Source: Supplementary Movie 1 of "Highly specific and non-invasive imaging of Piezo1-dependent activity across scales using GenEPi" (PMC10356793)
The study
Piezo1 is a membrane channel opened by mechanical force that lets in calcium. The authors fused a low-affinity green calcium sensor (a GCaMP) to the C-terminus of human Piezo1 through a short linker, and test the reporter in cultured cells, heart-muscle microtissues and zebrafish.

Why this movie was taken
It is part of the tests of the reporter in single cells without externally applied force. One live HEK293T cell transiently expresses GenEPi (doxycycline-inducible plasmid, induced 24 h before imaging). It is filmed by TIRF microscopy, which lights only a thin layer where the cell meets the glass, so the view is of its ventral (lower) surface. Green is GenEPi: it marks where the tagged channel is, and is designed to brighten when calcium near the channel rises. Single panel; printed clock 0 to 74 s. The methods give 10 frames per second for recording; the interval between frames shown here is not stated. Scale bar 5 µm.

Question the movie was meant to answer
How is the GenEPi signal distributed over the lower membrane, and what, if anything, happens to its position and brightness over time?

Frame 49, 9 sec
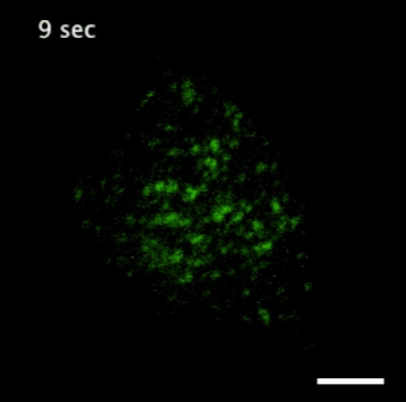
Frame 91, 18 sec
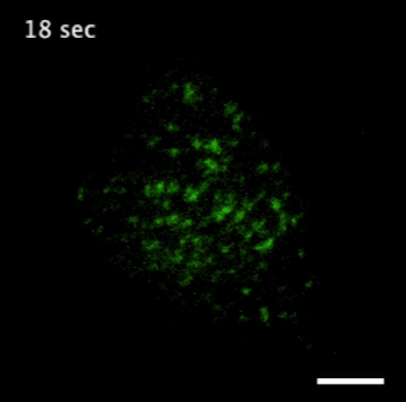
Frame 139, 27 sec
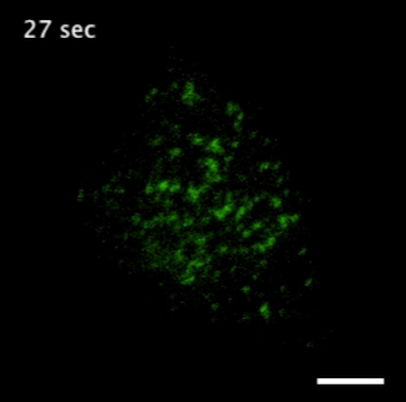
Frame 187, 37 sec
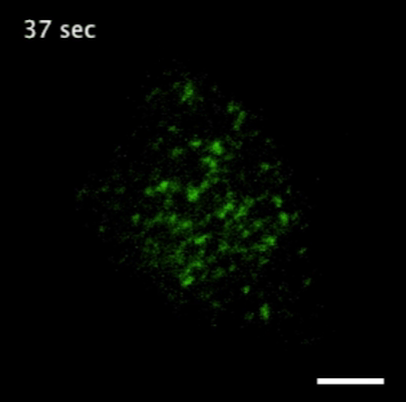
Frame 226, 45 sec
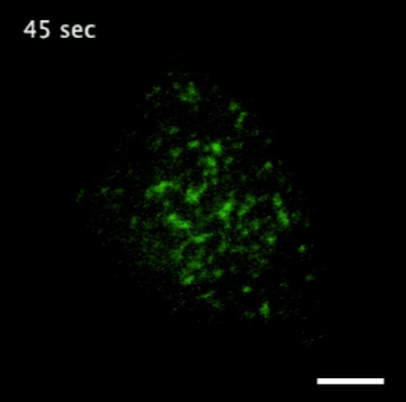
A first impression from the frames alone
GenEPi sites transiently line up as parallel diagonal streaks, then round up again. Seen: from about 12-14 s the central streak, the site to its right, shorter segments below, and the lower right-flank patch all lengthen along one shared diagonal, roughly a micrometre apart. Thin lines extend from some of them at about 20-33 s. After about 50-60 s most of these sites are compact spots and the shared direction is much weaker. The notes treat the sites one by one and miss this common orientation. Inference: channels or channel-bearing membrane may be organised for tens of seconds by an oriented structure such as ventral actin bundles, adhesions or microtubule-guided ER. Reported links between Piezo1 and adhesions in other cells make actin or adhesions plausible, but nothing here labels them. If real, ordering and loss of order without external force would be a mechanical context for the channel that brightness alone does not show.

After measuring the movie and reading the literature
Shared diagonal streaks are mostly whole-image spot stretching
In the one cell filmed, the channel patches do lean along a shared diagonal, but so does the average spot in every part of the cell at every time, so most of the common direction is probably an imaging effect, with only a weak fading alignment of a few patches on the right left to explain.

The movie shows the underside of one HEK293T cell in which a Piezo1-linked calcium reporter appears as dozens of patches. The first reader proposed that patches on the right line up along a diagonal at about 12 s and later round up, guided by some cell structure.

The decisive tests came out mostly against this. When every spot is averaged by region and time, the mean spot is stretched at about 40 degrees in 12 of 12 bins, in the right, left, upper and outer cell, early and late. Individual spots share that direction at fine scale in 11 of 12 bins. A direction common to the whole image is what slightly imperfect optics would give. With no beads and no second TIRF cell, that cause is inferred; a cell-wide structure is not excluded. My first, coarser measure had scored the upper cell as unordered and led me to dismiss optics; that was wrong.

The timing fails too. Right-half order is already 0.24 at the start and 0.26 when the streaks are said to form; only 13 of 32 sites gained alignment. Of four right-side sites followed, one lengthens and then rounds; the others turn, do not lengthen, or run across the diagonal. No 1-um spacing was found.

What survives is a modest late decline on the right. Order falls to 0.15, in 9 of 9 shifted windows, and 22 of 32 sites fall against 11 of 21 and 12 of 22 elsewhere. At 0.9-1.5 um scale, right-half anisotropy drops from 0.42 to 0.11, which spot stretching alone would not produce. Yet a tile bootstrap leaves the decline marginal (p = 0.056), and masking four sites removes most of it. A few irregular patches changing shape would suffice.

The mechanism is untested: no actin, adhesion, microtubule or ER label was filmed. In HEK cells on plain glass, another group saw no Piezo1 plaques or co-localised mature adhesions. GenEPi does reside partly in ER by confocal, so ER remains a possibility for any real residue.

The paper reports even distribution and mobile clusters, not orientation. Fig. 3, Supplementary Figs 12 and 13 and the Note 1 figure were opened. The nearest published result is linear organisation of Piezo1 puncta at the rear of a migrating stem cell. The other movies opened are not TIRF, so repetition is untested. The useful next check is cheap: measure mean spot shape in beads or other cells from the same microscope. If the same diagonal appears there, the common direction is optical.

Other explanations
1. A real oriented ventral structure (actin, adhesions, microtubule-guided ER) aligns right-half channels and its order dissolves; about 0.15. For: fading micron-scale order on the right, 22 of 32 sites falling. Against: no label; order present from frame 1; few sites carry it. Adhesions in particular: HEK-hP1 cells on plain glass lacked Piezo1 plaques and co-localised mature adhesions (PMC7930019). ER: GenEPi is found in ER by confocal and the TIRF depth was about 188 nm, but no ER label exists in TIRF, and line growth could not be resolved in kymographs.
2. Chance shapes and motion of a few patches, with no optical part; about 0.1. For: bootstrap p = 0.056. Against: does not explain the same direction in all regions.
3. Cell reshaping or changing height above the glass; about 0.1. For: the thresholded right edge moves out about 9 px and the left in by about 18 px. Against: the edge is threshold-dependent (the top edge jumps between 75 and 104 px); no topography channel.
4. Illumination fringes, drift blur or camera noise: unlikely. Spectral peak fixed and weak, drift small and mostly horizontal, noise anisotropy only 0.02-0.05 at about 10-40 deg. That noise direction is partly similar, so processing could contribute slightly.

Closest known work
Nearest: PMC12217361 (opened by passage): in a migrating neural stem cell filmed at 10 fps, a subset of PIEZO1-HaloTag puncta shows "linear organization at the back of the cells". Same: live linear order of Piezo1 puncta. Different: cell rear, endogenous channel, no fading reported in the passages read. Left as new here: only a modest decline of right-half alignment in one cell.
PMC12820997 (opened by passage): PIEZO1-tdTomato puncta cluster in structures reminiscent of focal adhesions in TIRF; low mobility.
PMC7930019 (opened by passage): Piezo1 plaques reach adhesions over hours in HEK cells on stripes; not seen on plain glass.
PMC6685976 (opened by passage): puncta spread over the surface and mobile; flickers near traction sites.
PMC10445746 (opened by passage): ER-membrane contacts look clustered in TIRF; a lead for the ER idea only.
PMC9645726 (Yao et al., Piezo1 at focal adhesions): could not be opened, not compared.

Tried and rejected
My own first reading, that the upper cell is unordered and an optical cause therefore unlikely: rejected after measuring individual spots. The coarse, brightness-weighted measure had hidden it.
Onset at 12-14 s: rejected.
Left-half fading: not claimed; weighted S falls but only 11 of 21 sites do.
Uniform lengthening then rounding: 1 of 4 right-side sites. Among 20 right-half sites aligned at 12-41 s, 16 fell, but selecting high values favours a fall; the reverse selection gave 6 of 12.
Regular 1-um spacing: not found.
Growth speed of thin lines: not measurable.
Not run for lack of data: bead images, a second TIRF cell, any actin, adhesion, microtubule or ER label.

